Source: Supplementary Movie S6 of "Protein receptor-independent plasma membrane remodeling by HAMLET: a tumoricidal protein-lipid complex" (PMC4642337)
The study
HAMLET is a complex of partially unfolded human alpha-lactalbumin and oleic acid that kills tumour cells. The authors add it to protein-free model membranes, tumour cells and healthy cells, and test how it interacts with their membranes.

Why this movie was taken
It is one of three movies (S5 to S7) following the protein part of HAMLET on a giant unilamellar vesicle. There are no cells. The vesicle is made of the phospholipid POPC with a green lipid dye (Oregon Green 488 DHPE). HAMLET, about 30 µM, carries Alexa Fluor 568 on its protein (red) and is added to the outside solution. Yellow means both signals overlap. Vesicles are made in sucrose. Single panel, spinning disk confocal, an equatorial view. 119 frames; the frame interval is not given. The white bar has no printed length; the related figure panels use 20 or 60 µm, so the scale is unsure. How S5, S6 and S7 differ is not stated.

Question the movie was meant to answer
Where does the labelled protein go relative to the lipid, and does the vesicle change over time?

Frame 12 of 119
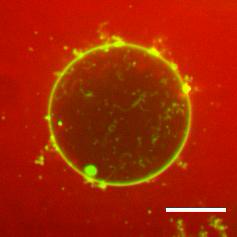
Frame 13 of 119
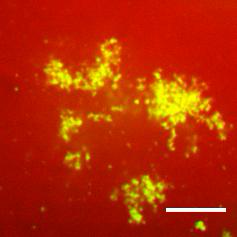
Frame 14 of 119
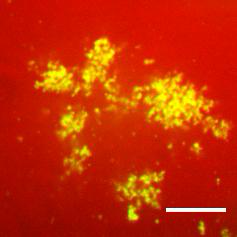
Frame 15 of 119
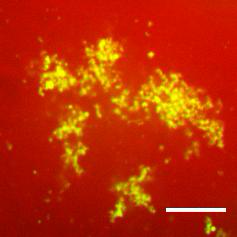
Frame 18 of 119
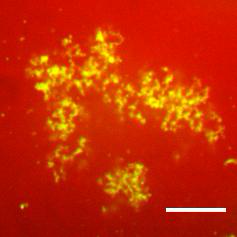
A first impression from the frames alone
Outlying granules stay in focus while the vesicle disappears, a possible internal focus control. Seen: granular lipid clumps lie in focus at the lower-right margin in frames 1 to 12, in the same plane as the sharp rim. Compact, fairly sharp lipid-rich granules are still near that margin in frames 13 to 15, after the rim has gone. Inference: a large focus shift should have blurred or replaced this material too, so its persistence favours a real loss of the vesicle. The notes left a focus shift open and did not use this material. Limits: it moves, sits at the field edge, and I cannot prove the granules are the same ones. If the plane did not change, the later flat network may hang at the former equator height rather than lie on the chamber floor.

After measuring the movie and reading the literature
Edge debris cannot prove the vesicle burst
The sharp lipid specks near the picture's edge change at the same moment as the giant vesicle vanishes, so they cannot show that the focus stayed put; whether the vesicle truly burst, as the paper says, is likely but not proven by this movie.

A giant lipid vesicle bathed in red-labelled HAMLET is intact for twelve frames and is replaced by yellow clumps in frame 13. The first reader proposed that sharp granules at the lower-right margin, still present afterwards, prove that the focus did not move. That test fails, in the one event available.

The granules are not demonstrably the same. Three irregular clumps in frame 12 become one compact, brighter body and an edge fragment. Their area falls from 317 to 119 pixels, and the corner's frame-to-frame match is worst exactly at this step, 0.19, recovering to 0.81. From frame 18 the corner is nearly empty. Movie S7, where the focus visibly moves, shows sharp debris again at a different level.

A second test also went against a steady field. In frame 12 the red signal of the debris, relative to its green, drops in three of three regions, including the far corner (0.084 from 0.127-0.134). S7 shows the same kind of drop when its focus starts to move (0.034 from 0.052-0.056). Part of that red exposure was therefore probably taken with the field displaced, out of focus, or stirred by flow.

Real collapse still seems the better account, at about 0.6. In frame 12 the green rim is complete, but red rises only in the upper lumen, 0.771 of outside against 0.661-0.674 before, with the lower lumen unchanged. In S7's focus move the rise is nearly even all round. After the switch the lumen shadow is gone to within 1%, the clumps dim at once (bright pixels 2399 to 682 in eight frames), and no vesicle returns in 107 frames. Against this, a fully defocused vesicle in S7 also loses its shadow, a vertical plus sideways jog could give a crescent, and free specks broaden slightly. A move of plane or stage alone keeps about 0.35.

Seen: the switch, the replaced debris, the lopsided red change, the field-wide dimming. Untested: the cause, any pore, whether entry precedes rim loss, and the height of the later network. None of three other movies repeats the event.

The paper already calls this sequence "Collapse" (Figure 2A) and reports leakage on collapse (its Supplementary Figure S1 was not available). Bursting into clusters or tubules is known with other triggers. What is left is a technical caution about this single movie, which only stage data or a z-stack could settle.

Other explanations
1. First reader's claim: persisting granules show the plane did not change. For: sharp objects remain near the margin and debris reshapes every frame. Against: replacement at 12->13, red dimming of the same corner debris in frame 12, and sharp debris at another level after a real focus change in S7 frame 7. About 0.05.
2. Plane or stage move only, vesicle intact out of view. For: whole-field red dimming in frame 12 matching S7, replaced corner debris, broader specks. Against: lopsided rise, no shadow, immediate relaxation of clumps, no return in 107 frames. About 0.35.
3. Real collapse together with bulk flow or refocusing. Fits all the measurements; the collapse part is the 0.6 above.
4. A cut or other field. Against: continuous red background and shading, partial change already in frame 12. About 0.05.
5. Network at former equator height versus chamber floor: not testable.

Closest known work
Nearest is the source, PMC4642337 (opened, passages and figures): same movie, collapse already named; it lacks the focus argument and the frame-12 change.
PMC11481189 (opened, passages): photo-oxidised giant vesicles explode through an opening pore, some ending as a lipid aggregate cluster; similar end state, different trigger, pore resolved.
PMC8188222 (opened, passages): electroporated charged vesicles burst into tubular networks with rapid loss of contents; neutral POPC vesicles resealed.
PMC2826418 (opened, passages): HAMLET binds giant vesicles and makes small negatively charged ones leak; no single-vesicle collapse in the passages read.
Left as new: only a technical caution about this one movie, that its debris cannot certify the focus and that frame 12 is a mixed exposure.

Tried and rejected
Margin contrast as a focus test: equal across the switch but on different objects. Loss of lumen shadow as sole proof: S7 frame 5 loses it too. Free-speck width: slightly broader after, against an unchanged plane. Search for a displaced red ghost of the debris in frame 12: none (correlation -0.047, earlier frames -0.072 to 0.006), but a defocused ghost would be missed. Red-to-green debris ratio: came out against a constant plane, so collapse was lowered from 0.85 to 0.6. S7 small-vesicle window gave no contrast, discarded. Abrupt loss in S5 and S1A: none, lowest correlations 0.87 and 0.82. Fine red detail may contain green through video compression.

